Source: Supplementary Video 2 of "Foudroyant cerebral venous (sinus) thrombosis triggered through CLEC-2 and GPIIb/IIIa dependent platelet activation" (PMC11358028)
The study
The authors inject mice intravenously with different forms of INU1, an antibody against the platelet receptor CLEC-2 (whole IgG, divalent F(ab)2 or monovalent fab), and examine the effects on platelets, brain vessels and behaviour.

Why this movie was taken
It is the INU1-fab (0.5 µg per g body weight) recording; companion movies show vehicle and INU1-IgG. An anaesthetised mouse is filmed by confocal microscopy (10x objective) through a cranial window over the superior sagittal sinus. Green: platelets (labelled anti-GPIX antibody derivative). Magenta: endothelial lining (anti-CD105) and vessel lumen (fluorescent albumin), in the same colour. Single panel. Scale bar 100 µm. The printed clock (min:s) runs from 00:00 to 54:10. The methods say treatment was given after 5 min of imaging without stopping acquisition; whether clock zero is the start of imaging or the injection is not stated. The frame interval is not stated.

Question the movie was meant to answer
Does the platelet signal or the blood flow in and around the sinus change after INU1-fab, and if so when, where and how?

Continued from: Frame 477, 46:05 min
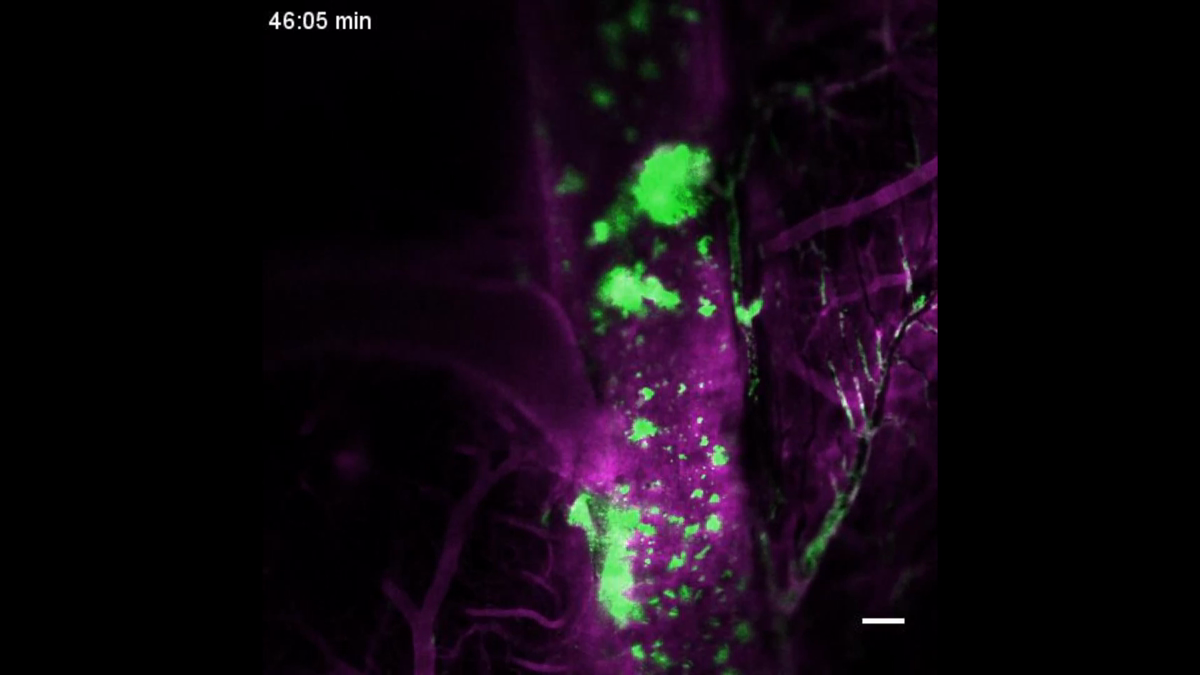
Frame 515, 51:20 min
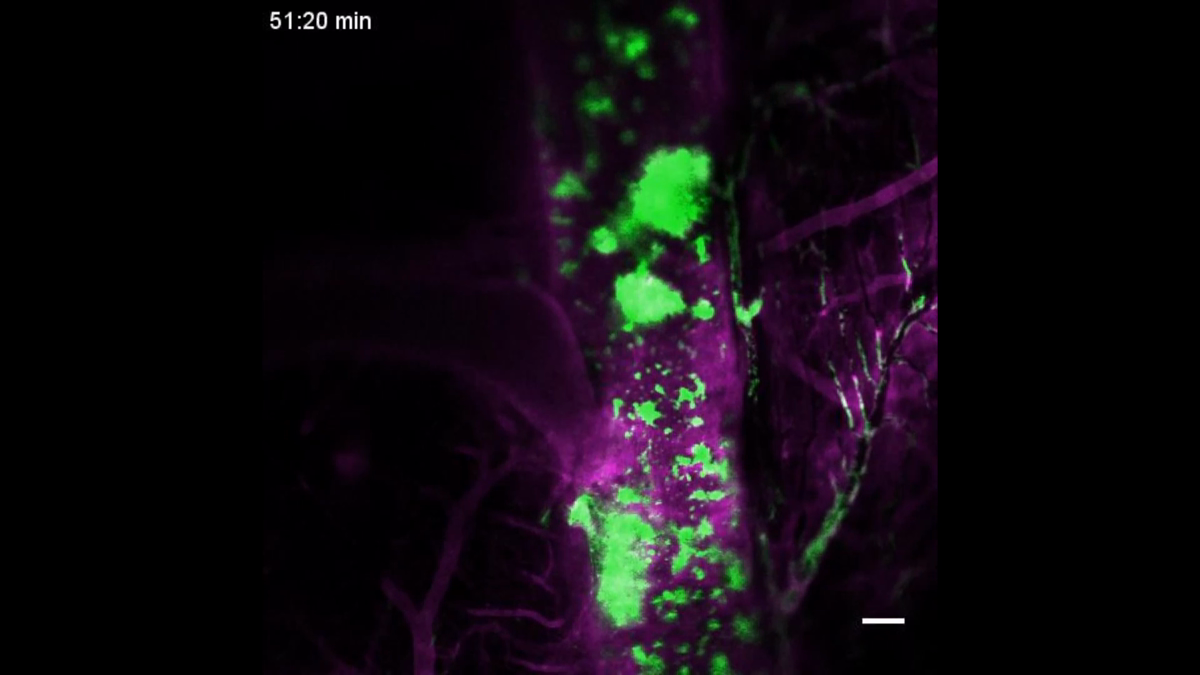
Platelets are re-seeding the sinus after one more loss, and this time most new clusters persist and link up. The star-shaped cluster creeps about 20 µm toward the side-vein confluence, then disappears between 46:45 and 46:55. A neighbour a third its size shifts nearly 30 µm toward the empty site and enlarges, but together the two lose about 60% of their platelet area. Most of the star was therefore probably torn off, with some platelets recaptured. Fresh specks gather at the sinus wall by the side-vein mouth in the same step.

Around the surviving cluster, which becomes star-shaped in turn, small clusters multiply mainly between 46:55 and 48:45. They then hold position and coarsen until 51:20, especially along the wall opposite the side vein. Persistent local recruitment fits better than passing fragments.

The wall cluster closes its internal gap by about 49:35 and then holds as a smooth wedge, suggesting infilling plus contraction. The wall deposit's strand broadens into a dense sheet as platelets fill its sheltered pocket. The tributary plug makes no further lurch and, unlike before, does not retreat. Its outlying lump regrows and the haze between them brightens, so that tether was not permanently lost. Albumin still surrounds the deposits, with no visible occlusion.

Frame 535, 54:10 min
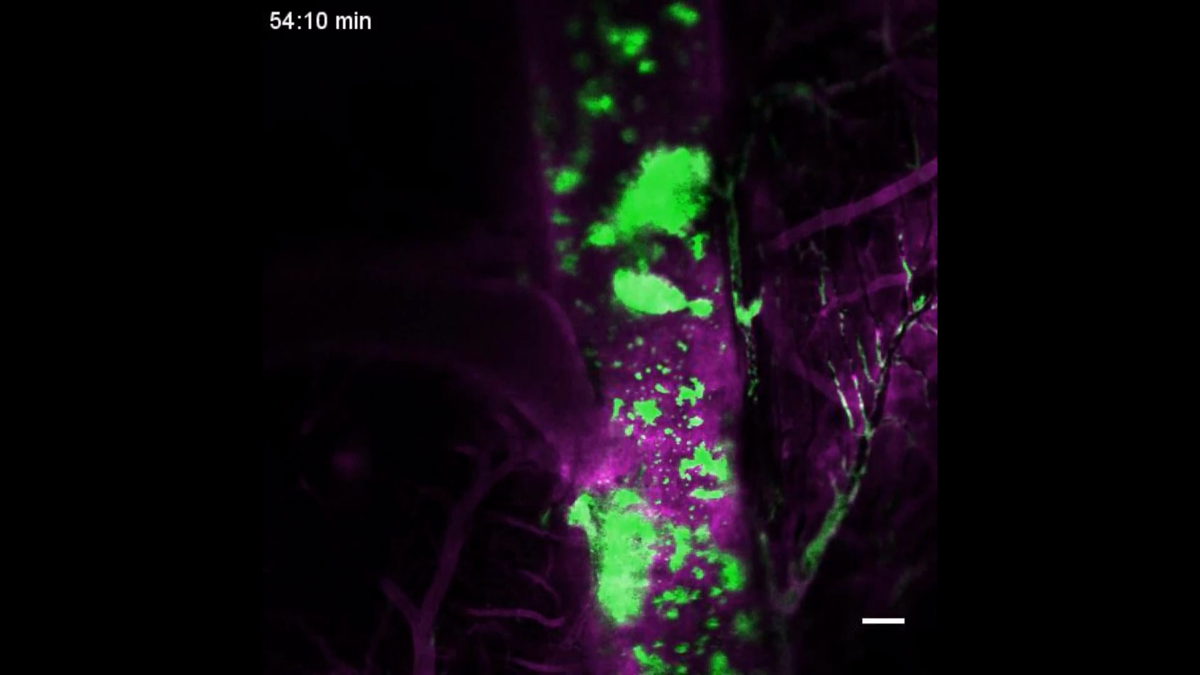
The platelet deposits are maturing by contracting and linking with neighbours, and nothing large clears before the recording ends. The wall cluster withdraws its ragged lower edge by 52:45 and becomes a smooth lens. A narrow neck joins it to a small satellite from about 52:20. Actomyosin pulling across platelet links, with local recruitment filling the gap, would explain both.

The tributary plug changes late: between 53:45 and 54:10 its outlying lump stretches into a thick arm continuous with the plug, so that link has been rebuilt. Nearby wall clusters shift and blur slightly then, so a small focus change may contribute. The newer star-shaped cluster and most of its neighbours hold, while fine specks near it come and go.

Albumin still surrounds the deposits, leaving the sinus narrowed but not visibly closed. Deposition has thus been sustained after fab exposure despite repeated shedding, but this recording alone cannot attribute it to the fab.

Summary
The superior sagittal sinus drains cortical blood, and its endothelium normally keeps platelets from sticking. Here platelets began with a few pre-existing deposits (00:00, the time of injection) and changed little until about 10:25. They then adhered at many sinus sites and recruited others, forming thrombi mainly at venous inlets. By 22:45 a thrombus about 300 µm long lay at the broad side-vein confluence. It frayed, slid partly away from the vein and vanished between 34:15 and 34:25, most likely as an embolus.

Platelets re-seeded within a minute. Many early specks were lost by 37:10, but from about 38:00 neighbouring deposits linked and enlarged. The tributary plug lurched toward the confluence at 34:25, 41:05 and 45:40–46:05; it crept back after the first two lurches but not the third. The last lurch was followed by loss of a linked row (45:55) and of the star-shaped cluster (46:55). Deposition then outpaced loss: by 54:10 the plug, wall cluster and wall sheet were large, with many smaller clusters between them. The thrombi therefore cycled through capture, probable contraction and shedding. Albumin continued to outline spaces around them, so the narrowed sinus was not visibly closed.

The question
Yes for platelets, partly for flow. The platelet signal clearly changes: few deposits at 00:00, scattered adherent clusters by 13:50, a confluence thrombus at 22:45, re-seeding at 35:50 after its loss, and widespread thrombi at 45:15 and 54:10. Onset near 10:25 is about ten minutes after fab. Flow becomes disturbed: albumin drops abruptly around the first lurch and during the other two, vessels outside the sinus do not dim with it, and thrombi move or detach, but velocity is not measured and complete stasis is not shown. The vehicle recording shows no deposits over 40 min, although labelled platelets are hard to discern there at all. The INU1-IgG recording, with labelled platelets visible in small vessels, shows only sparse, stationary specks in the sinus over an hour. This supports an effect of the fab over surgery or imaging, but one animal per condition, and this mouse's pre-existing deposits, limit it. In other work INU1-fab causes cerebral venous thrombosis within minutes, prevented by loss of CLEC-2 or by blocking αIIbβ3 (PMC10907225).

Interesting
1. The most compact thrombus detached whole (34:15–34:25). Contraction may strengthen platelet–platelet links more than wall attachment. Loss is clear; embolism is likely, but the mechanism is a guess. Faster volumetric imaging, labelled platelets sought in the lungs, and myosin inhibition would test it.

2. Drag on the deposits alternates. As albumin brightened (35:30–37:10, 43:45–45:15) the plug crept away from the confluence; between these phases a free cluster slid the same way at about 10 µm/s (38:35–39:00). When albumin fell, within about 30 s, the plug jumped toward the confluence and tethers tore afterwards. I am confident of the coincidence and the order, less so of the cause: surges of red-cell-rich blood between slow, plasma-rich phases, perhaps with flow reversal. Labelled red cells with fast line scans, alongside blood-pressure recording, would test this.

3. Growth is site-selective. The cup-shaped deposit beside the sinus barely changes and the broad side vein stays largely free of deposits, while sinus inlets accumulate thrombi. Local shear or endothelial differences could explain this. The pattern is clear in this plane, the cause uncertain. Flow mapping, wall staining for von Willebrand factor, fibrinogen and podoplanin, and repeat animals would help.

